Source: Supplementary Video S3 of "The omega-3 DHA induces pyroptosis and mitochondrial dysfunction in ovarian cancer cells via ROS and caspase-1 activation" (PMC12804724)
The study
The authors treat cultured A2780 human ovarian cancer cells with docosahexaenoic acid (DHA), an omega-3 fatty acid, and examine cell viability, type of cell death, oxidative status and mitochondrial function.

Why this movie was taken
It is part of the live imaging of membrane integrity. Attached A2780 cells in a 48-well plate were put in medium with propidium iodide (6 µg/mL), treated, and imaged on a CELLCYTE X from immediately after treatment. Propidium iodide (red) does not cross an intact plasma membrane; it enters cells whose membrane is permeable. The grey image is transmitted light. Single panel. The caption does not give the condition: the text names 50 and 100 µM DHA plus unstimulated cells, and by file order this is probably 100 µM DHA, but that is unsure. The printed clock runs from 00:00 to 24:00, read as hours:minutes; the methods list images every 4 h, but the movie's own frame interval is not stated. Scale bar 100 µm.

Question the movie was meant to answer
Does propidium iodide uptake by the cells change over 24 h, and if so, when and in which cells?

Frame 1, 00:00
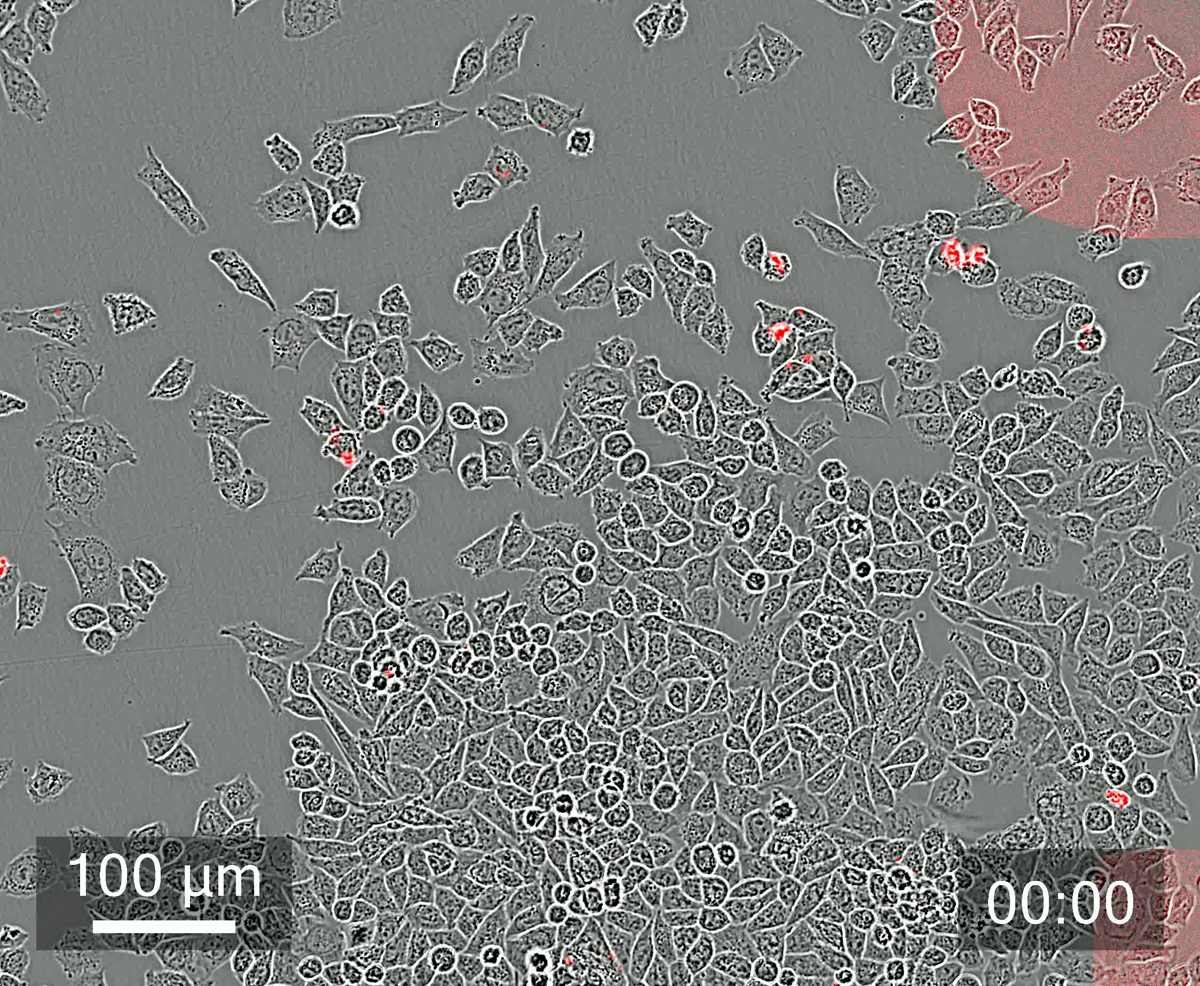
These A2780 ovarian cancer cells grow attached to plastic, packed into a near-continuous sheet that gives way to small groups and single, spread or elongated cells beyond its edge. Each cell's plasma membrane is a lipid barrier that keeps out propidium iodide, a charged dye that brightens when it binds nucleic acid, so signal inside a cell reports that this barrier has failed, not which death pathway broke it. DHA, known from other work to enter membrane phospholipids, has six double bonds that make it prone to peroxidation; the experiment asks whether exposure eventually permeabilises the cells, though this well's dose is uncertain.

At the start, nearly all cells exclude the dye and keep crisp borders and flattened, adherent shapes, including throughout most of the sheet. A small minority already carry propidium iodide, mainly rounded or clumped cells in the looser groups, with only a few faint specks in the sheet. Since imaging began immediately after treatment, these are probably background deaths from culture or handling. Many other rounded cells exclude the dye; some may be dividing, others loosely attached or in early death, and one frame cannot separate these. The diffuse signal in two corners covers bare plastic as well as cells, so it is background rather than uptake.

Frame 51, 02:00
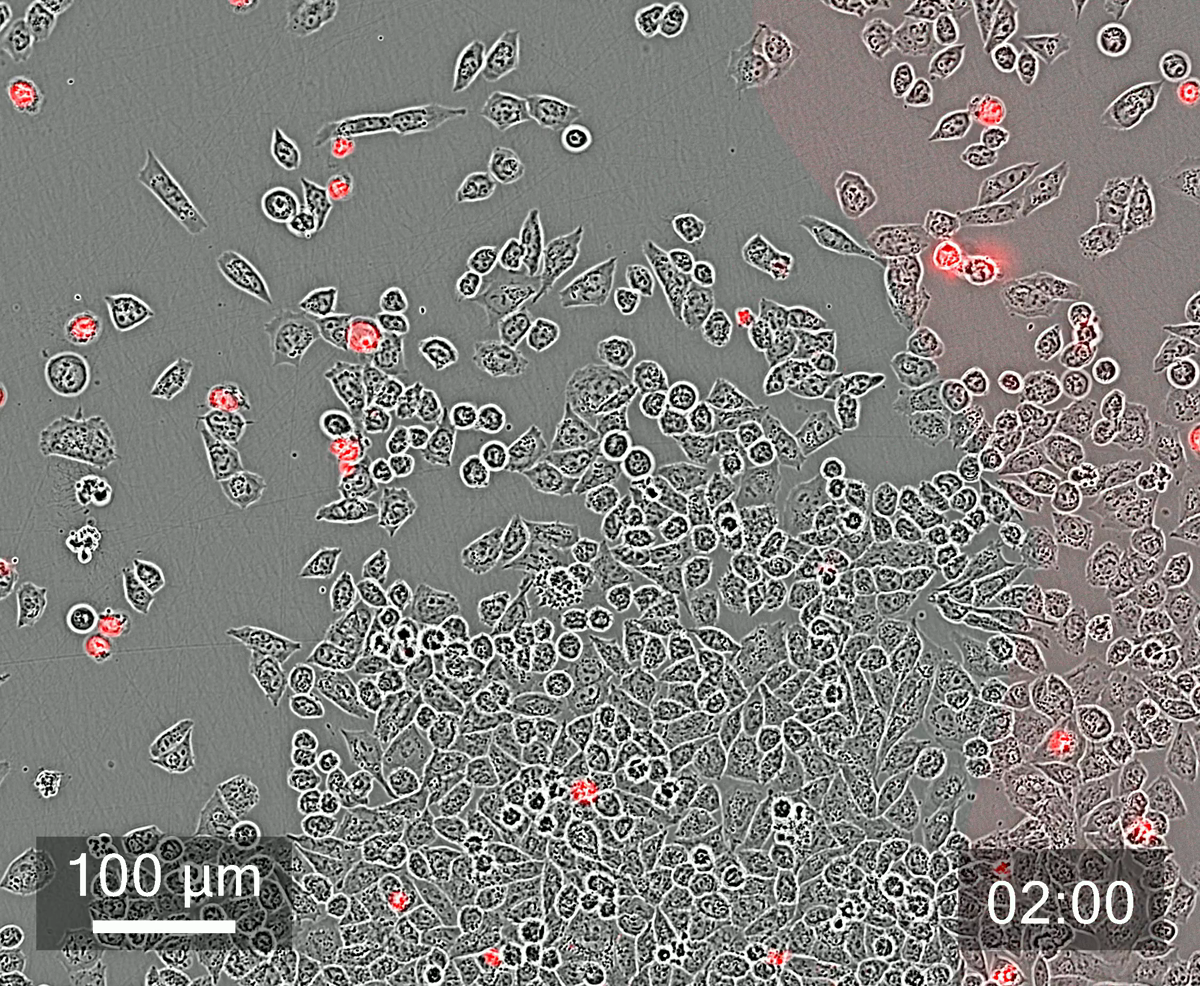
The cells are now losing adhesion and, in a growing minority, their membrane barrier, with most of the new uptake appearing in the second hour. Fresh propidium iodide entry shows in rounded cells among the scattered groups and at separate points in the sheet, so failure is cell by cell rather than a spreading front. One isolated, spread cell was still flat at 01:00, then rounded and stained by 02:00.

Shape changes come before permeability in several cells: spread cells beyond the sheet have contracted, one into a cluster of blebs, yet still exclude the dye. Weakening of adhesion and the actin cortex would explain this, but blebbing alone does not identify the death pathway. Many dye-negative cells now contain conspicuous dark granules, possibly lipid droplets storing fatty acid, or stress vacuoles.

Some early signal has left cells that now look dye-free, so part of what I called background death was probably stained debris lying on them.

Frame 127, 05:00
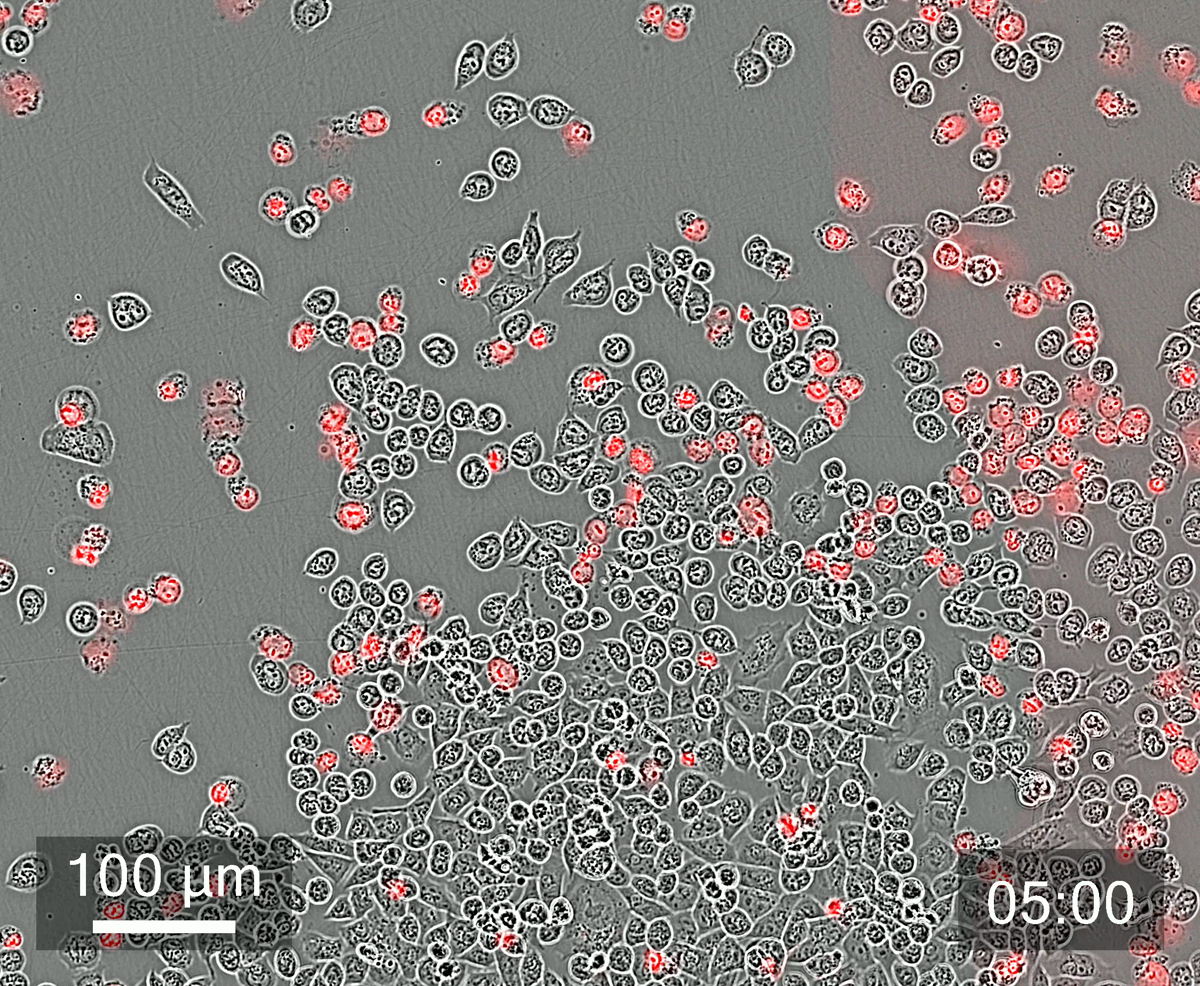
Membrane failure is now accelerating, and most of the loosely packed cells have lost their spread shape. Propidium iodide-positive cells increase gradually to 04:00, then sharply by 05:00, mainly among scattered groups and along the sheet's looser margin. Rounding comes first in many cells: two flat neighbours beyond the sheet were round but dye-excluding at 03:00, and both stained by 04:00. Adhesion and cortical control therefore probably fail while the membrane still holds.

I should qualify my cell-by-cell reading: at the sheet's right margin, a few stained cells at 03:00 have become a dense patch by 05:00, as adjacent cells joined them. Lipid peroxidation passing between neighbours, as reported in ferroptosis, could do this, but so could shared local exposure or similar vulnerability.

The sheet's interior still largely excludes dye, although many cells there are contracting and rounding. Crowding may protect them, through cell contacts or less fatty acid per cell.

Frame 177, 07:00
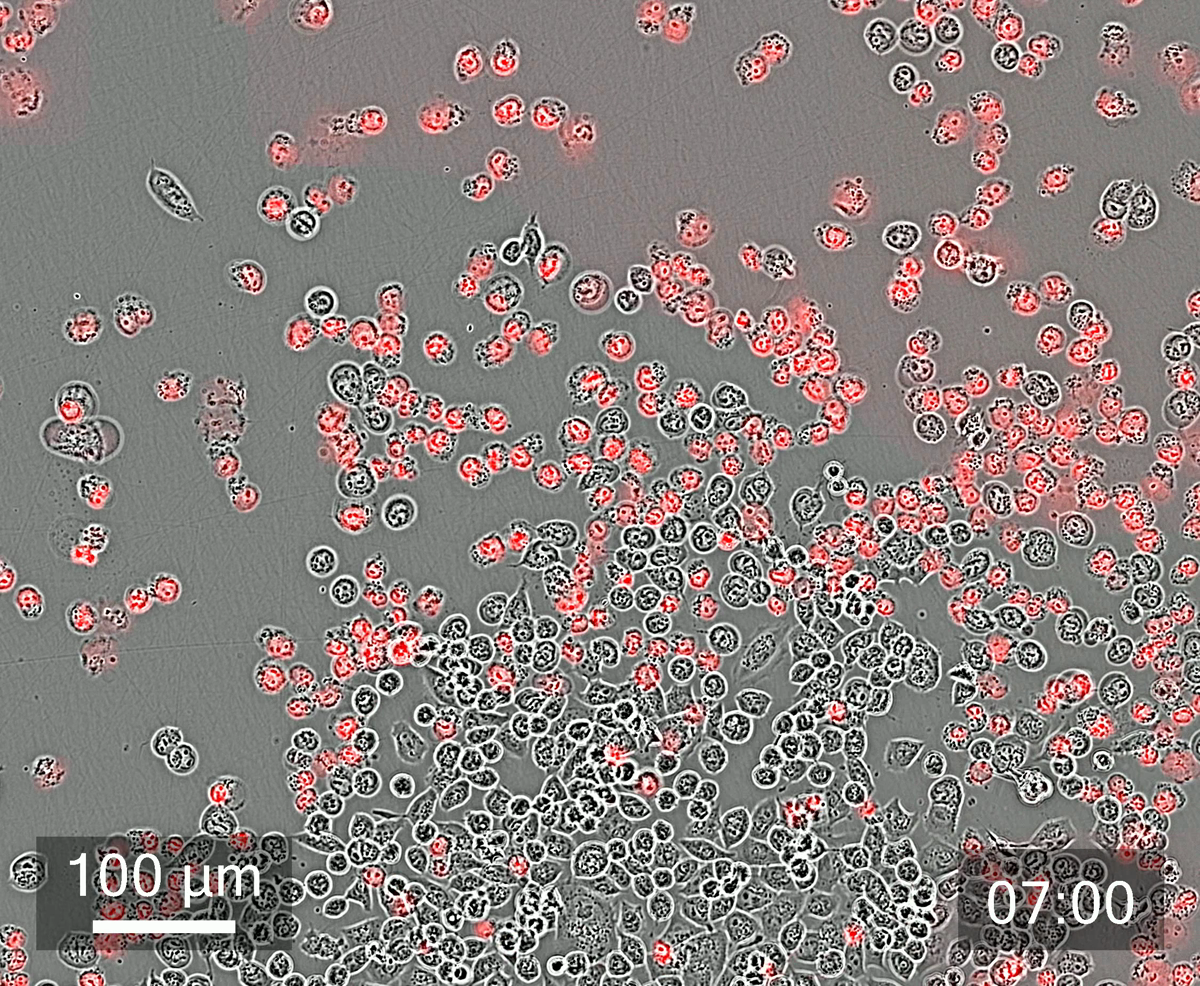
Membrane failure has now become the majority outcome among cells outside the dense sheet, and it has already taken about half or more of the cells in the sheet's upper third. Those cells are packed far more tightly than the scattered ones yet are failing almost as early, so close packing alone does not protect. Two doublets about 35 µm apart on bare plastic still excluded propidium iodide at 06:00, and both cells of each are stained at 07:00. Similarly exposed cells may therefore reach a breaking point together, although other isolated doublets still exclude the dye.

In a row of touching rounded cells, the outer end stains by 06:00 and most of the rest by 07:00, so local spread remains possible. Contact is not sufficient, though: two cells touching one already stained at 05:00 still exclude the dye.

Stained cells keep a labelled nucleus inside a ragged, granular remnant, so they have not simply burst and vanished. A large cell that was fully dye-free at 06:00 has pushed out smooth bulges carrying a trace of propidium iodide, probably membrane lifting off a weakened cortex as the barrier starts to leak. Deep in the sheet most cells still exclude dye, but they are rounding and gaps are opening, so failure there is probably delayed rather than prevented.

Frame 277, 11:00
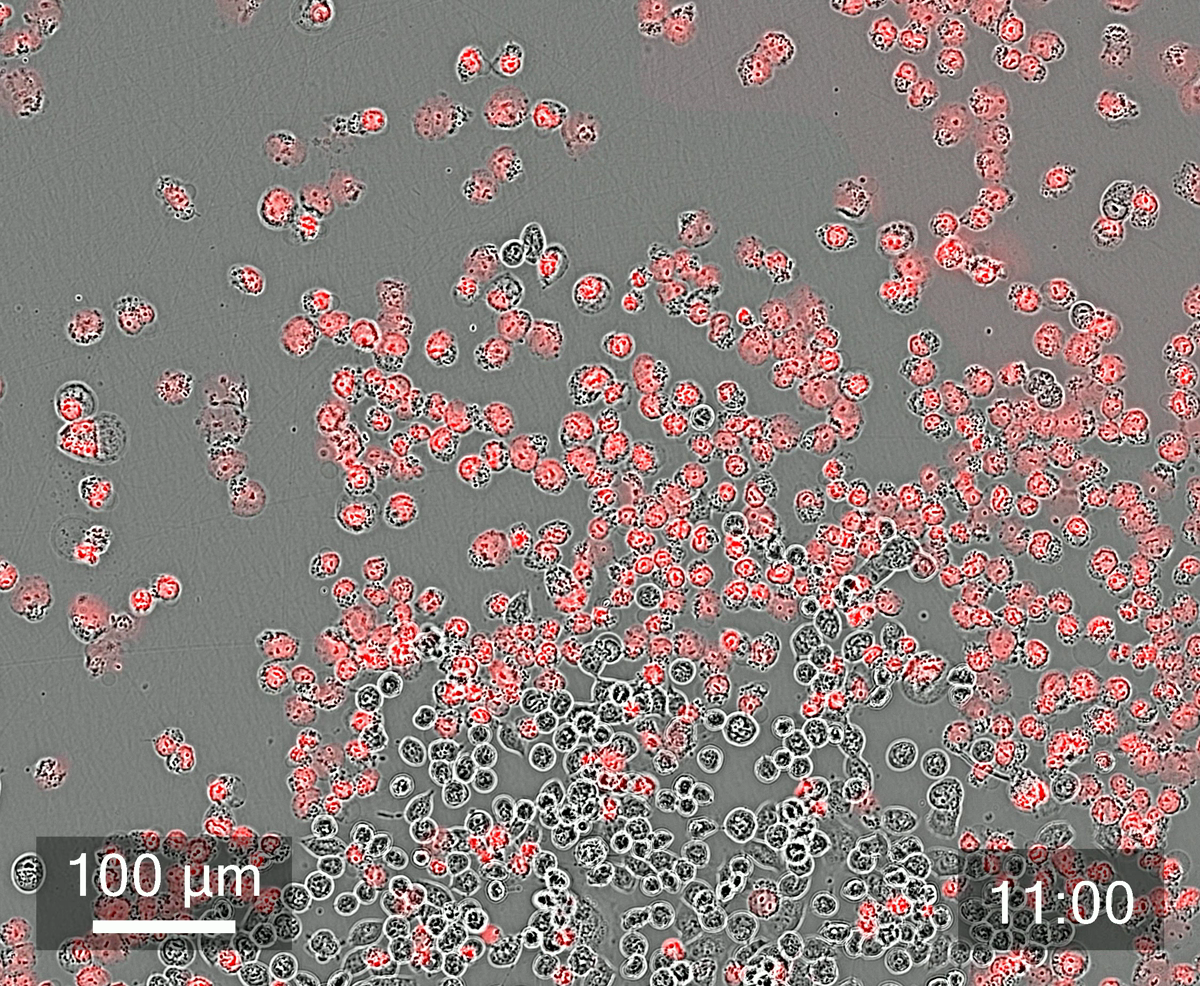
Membrane failure is now nearly complete among cells outside the sheet and throughout the sheet's upper third, so the boundary between permeable and intact cells now lies well inside it. Three dye-excluding neighbours near the upper edge at 07:00 are all stained by 11:00. One isolated spindle cell, still about 70 µm long at 07:00, had contracted to about 40 µm by 08:00 while excluding dye and was stained by 09:00, so it lost shape an hour or two before its barrier.

The bulging cell I described filled with propidium iodide by 08:00. At the sheet's right side, another cell had a dye-filled balloon at 09:00; by 10:00 the balloon had faded while the cell body stayed stained, probably because its contents leaked out. Many older remnants now show paler, more diffuse signal, perhaps from nucleic acid breakdown, though the fluorescence background also fell.

Deeper sheet cells mostly exclude dye, but many have rounded and separated, with stained clusters among them. This supports delayed injury rather than protection. Contact still does not dictate timing: of the two cells beside one stained at 05:00, only one has since failed.

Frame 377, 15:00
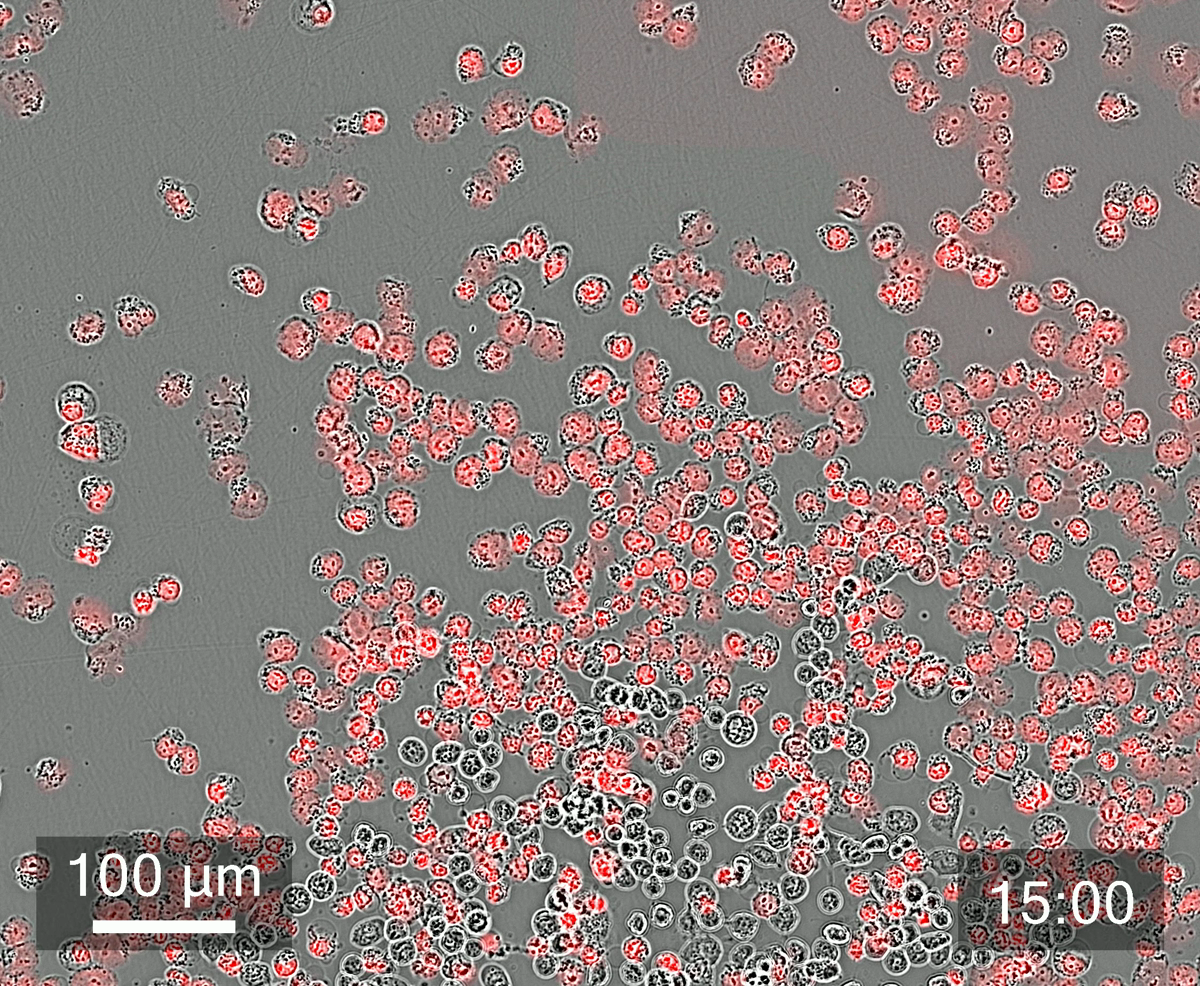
Membrane failure has now reached the sheet's interior, where stained cells are close to outnumbering intact ones. Uptake rises at many separate places as well as along the advancing boundary, so each cell's own tolerance probably matters along with local density. In the lower right of the sheet, a few stained cells at 11:00 have grown step by step into a large patch by 15:00, which fits local propagation or shared vulnerability. Yet a tight group of four rounded cells and a large single round cell nearby still exclude propidium iodide.

These holdouts were already round at 11:00, so the lag between rounding and permeability ranges from under an hour to more than four. Losing shape therefore starts no fixed countdown; intact cells may be using differing reserves of antioxidant defence or membrane repair. Two late survivors near the upper edge, dye-negative at 13:00, are now stained, while older remnants change little. None of the stained cells I can follow regains its barrier, and few flat cells remain.

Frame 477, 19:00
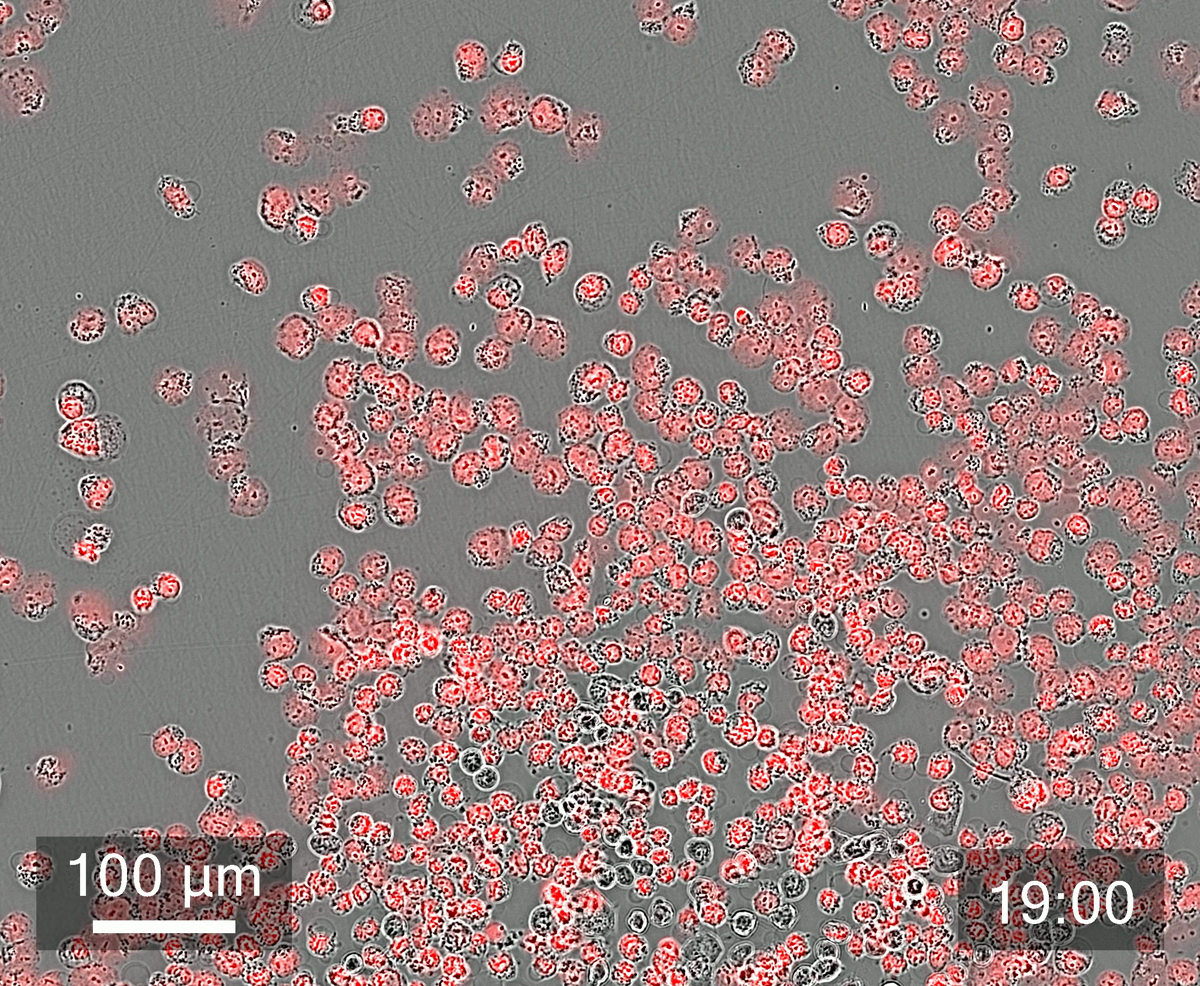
Membrane failure has now become nearly universal, leaving small pockets of dye-excluding cells in the deepest part of the sheet. The holdouts gave way at different times: one large solitary round cell admitted propidium iodide by 16:00, three of a compact group of four small cells near it by 17:00 and the fourth by 18:00, and most of a column of touching cells farther up only by 19:00. In another cluster to the left, two touching cells still exclude dye although former intact neighbours beside them have failed. Contact therefore does not force synchronous failure, and cells seem to differ in how long their repair or antioxidant reserves last.

A few elongated cells low in the sheet also remain dye-free, so shape loss is not yet complete. Cells deep in the sheet have outlasted the scattered ones by many hours, but few have escaped. Staining seems to jump between 18:00 and 19:00, but old remnants brighten too, so part of that is probably imaging. Those remnants stay in place as granular bodies, with no sign of recovery or regrowth into the vacated spaces.

